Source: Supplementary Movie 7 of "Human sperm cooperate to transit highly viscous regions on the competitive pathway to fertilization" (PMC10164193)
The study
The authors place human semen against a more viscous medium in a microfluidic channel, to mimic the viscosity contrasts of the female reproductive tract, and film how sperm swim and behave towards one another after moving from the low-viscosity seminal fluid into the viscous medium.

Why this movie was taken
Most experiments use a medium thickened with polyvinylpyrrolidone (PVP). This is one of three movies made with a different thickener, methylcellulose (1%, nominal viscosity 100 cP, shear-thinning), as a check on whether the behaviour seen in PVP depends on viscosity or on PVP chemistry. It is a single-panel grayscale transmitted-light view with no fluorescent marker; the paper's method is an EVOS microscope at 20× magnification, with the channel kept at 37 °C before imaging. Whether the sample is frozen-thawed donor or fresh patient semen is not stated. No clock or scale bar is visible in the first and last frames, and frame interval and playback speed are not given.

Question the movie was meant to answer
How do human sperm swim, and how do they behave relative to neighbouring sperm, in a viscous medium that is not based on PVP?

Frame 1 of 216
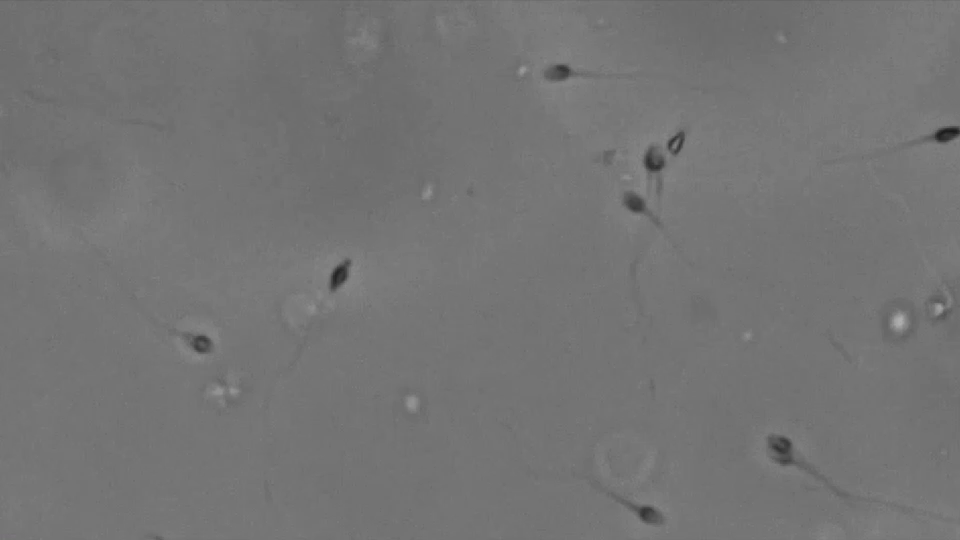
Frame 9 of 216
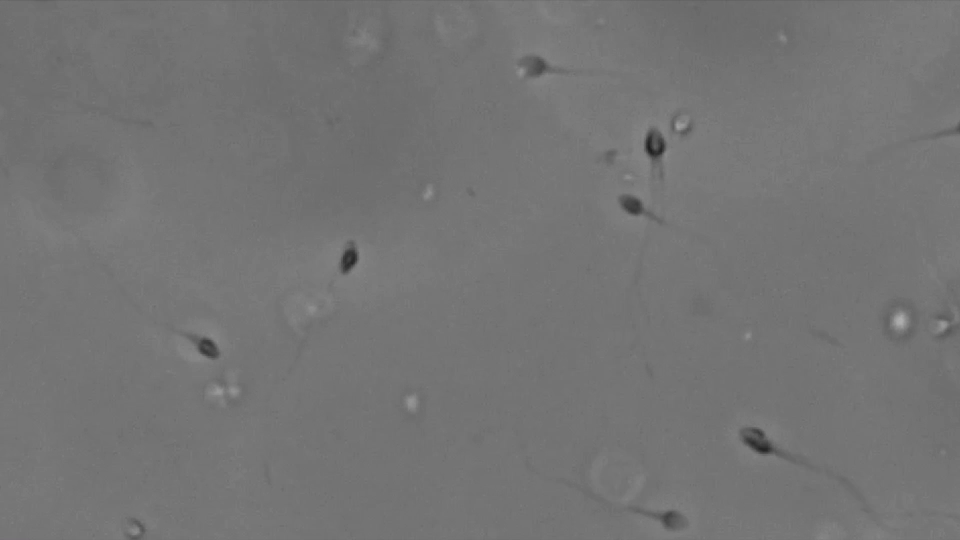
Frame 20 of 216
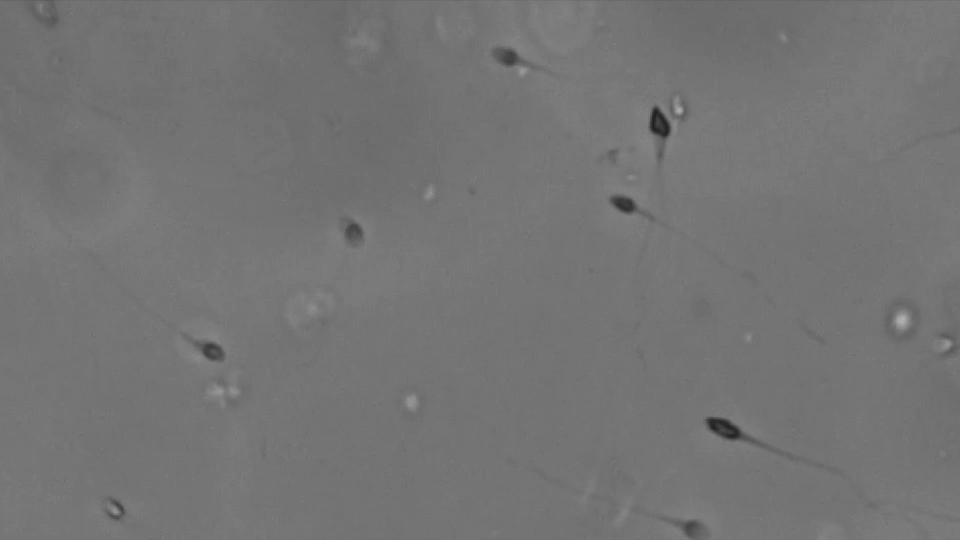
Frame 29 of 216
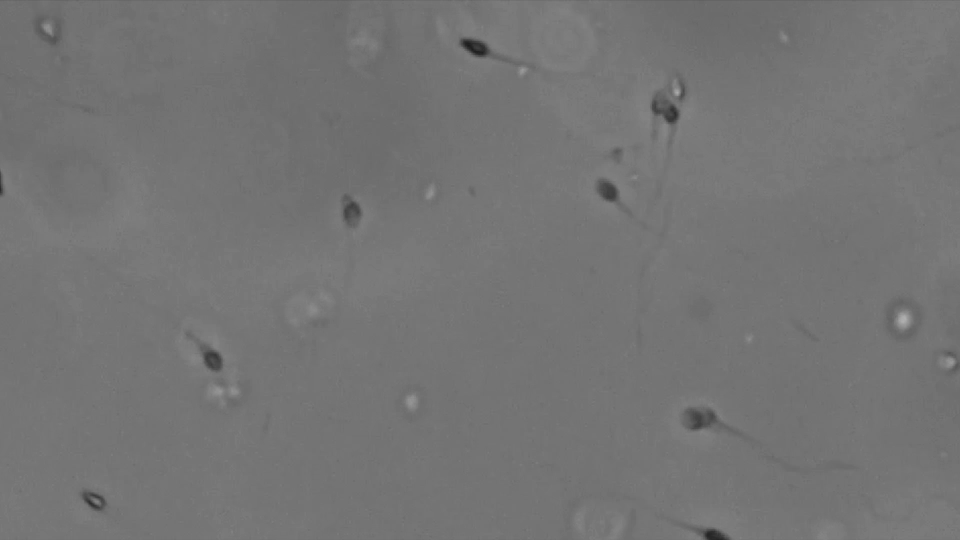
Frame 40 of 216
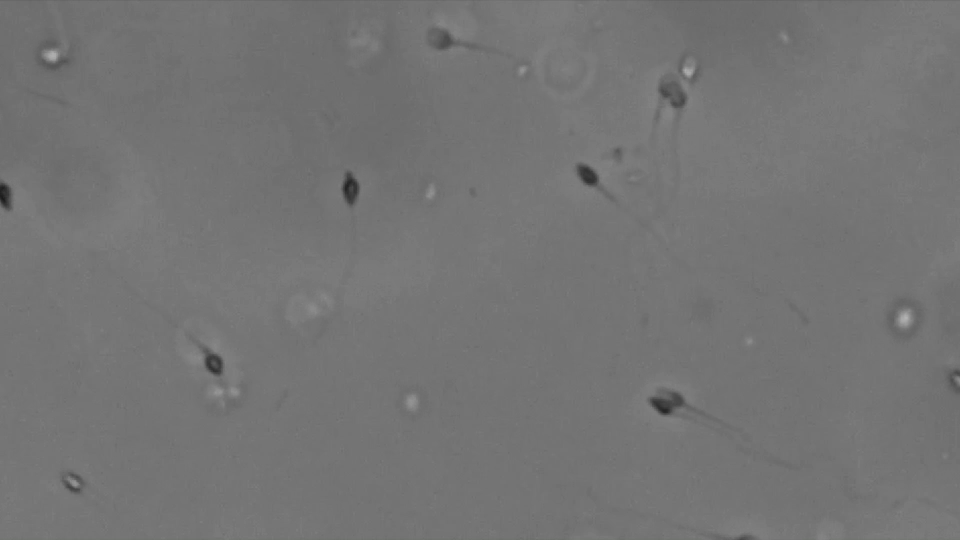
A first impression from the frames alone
Two sperm stay joined by their heads through repeated turns in methylcellulose and move as one rolling body. Seen: two heads and two flagella travel together for the whole movie, through at least six changes between flat-on and edge-on views (flat near 29, 58, 90, 148, 169, 203; edge-on near 20, 46, 71, 125, 158, 185, 216). Successive edge-on views are roughly 25-33 frames apart, except one gap near 54 frames (about 71 to 125). In that gap the heads pass through overlapping views and then stay closed up for a long stretch. Inference: a contact that survives repeated reorientation and turns both heads together looks more like flexible adhesion than fluid coupling. The doubled gap suggests a missed or stalled turn, perhaps while the heads slid or re-seated. This shows that lasting association does not need PVP.

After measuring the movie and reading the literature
Joined human sperm roll together, perhaps hinged
In thickened fluid, one pair of human sperm joined at the heads rolled together through nearly two full turns; an apparent missed turn was a normal part of a repeating cycle, in which the heads probably tilt a little against each other.

What these files cannot test comes first: how strong the join is, whether it is adhesion or fluid coupling, and which way the heads roll. No unattached neighbours came within 45 pixels to serve as a comparison.

What is seen is one pair of sperm. It was followed through 118 unique frames, with two heads and two flagella travelling together. The heads form one object in 108 of 118 frames; the other ten are pale flat views with gaps of 2-8 pixels that mostly close at a looser threshold.

The turns are real, but the first reader's missed turn is probably not. Edge-on views fall near frames 15, 48, 72, 125, 157 and 182, at intervals of 33, 24, 53, 32 and 25, so the order restarts. Pictures 111 frames apart match best, and mirrored pictures match at 53, as for a body turning once in about 110 frames. Only one long gap is complete, because the file ends during the second.

Is the pair rigid? Two single sperm served as a rigid control. All 8 of their testable edge-on events had an equally dark partner half a turn away. In the pair, 4 of 6 events did, while those at 48 and 157 did not. In Movie 5 one head also turned dark while its partner stayed pale. This suggests a hinge-like contact. Against it, the average half-turn asymmetry was no greater in the pair (0.23) than in the singles (0.26 and 0.18), the two unmatched events share one complete window, and darkness changes with focus. I put compliant contact at about 0.65 and a rigid bond seen through defocus at 0.25. A single focal plane cannot separate rocking from slipping; published work makes the same point about human sperm roll direction (PMC10729817).

The pair was not plainly faster than its neighbours: 2.74 pixels per frame, against 2.89 for one single and 1.8-2.1 for three others.

The source paper already reports the main result: groups attach at the head, stay attached, still roll, and form in methylcellulose. For another movie it says the heads rotate about the point of contact. Figures 1 and 3 and Supplementary Figure 3 show no roll cycle. In mouse sperm, attachment was said to prevent rolling (PMC4354980), a mild contrast. What is left is a small, unplotted detail about how flexible the join may be, in two pairs.

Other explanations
1. One-off stall or re-seating (first reader): against, the 33-24-53 order restarts as 32-25 and later frames match those about 110 earlier; but the second long gap is cut off. Probability 0.08.
2. Rigid bond, differences due to defocus or height: for, average asymmetry equals that of singles and pale views are blurred; against, singles in the same field keep 8 of 8 edge-on partners while the pair loses 2 of 6, and one head darkens alone in Movie 5. A pair is thicker than a single, so the control is imperfect. Probability 0.25.
3. Fluid coupling without contact: untested here, since no two unattached singles came within 45 px. Against: near-continuous contact, and the paper's formation and disbanding experiments. In Movie 6 two singles pass close and separate (by eye, n=1). Probability 0.07.
4. Slipping contact with net extra head rotation: not excluded in 2D. Probability 0.15.
5. One two-headed sperm: two flagella arise from two heads. Probability 0.02.
6. Frame duplication: regular, and singles in the same file give other periods.

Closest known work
Nearest: PMC10164193 (opened; source). Same: attached pairs that still roll, in methylcellulose, and heads rotating about the contact point (Movie 8). Left as new: only a measured turn cycle in one pair and an unmatched edge-on view suggesting head tilt.
PMC4354980 (opened, passages): mouse sperm tethered in duos or trios; attachment is said to prevent rolling. Differs: this human pair rolls.
PMC10729817 (opened, passages): human single sperm roll counterclockwise; no rolling in 36% in viscous non-capacitating medium; 2D imaging cannot give roll direction. It cites Linnet 1979/1981 on head-to-head agglutinates, which were not opened and could contain the same behaviour.
PMC7463926 (opened, passages): bovine head-to-head agglutination, mostly pairs; the passages returned describe no roll mechanics.
PMC5466690, PMC6197292 (abstracts only): clustering in viscoelastic fluid.

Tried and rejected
First tracker lost the pair at once (wrong start position); fixed in a check. Movie 5 and 6 automatic tracks slid onto one head and their plots are not relied on; Movie 5 retracked in a check. The shape mask failed on some pale frames (e.g. 168). Three edge-on views per orbit as proof of slip: rejected, because rocking gives the same images. Whole-trace half-turn asymmetry: no difference between pair and singles. Local control of close unattached pairs: none within 45 px. The top pair is too short. Frame rate was not found in the passages read, so times are in file frames.

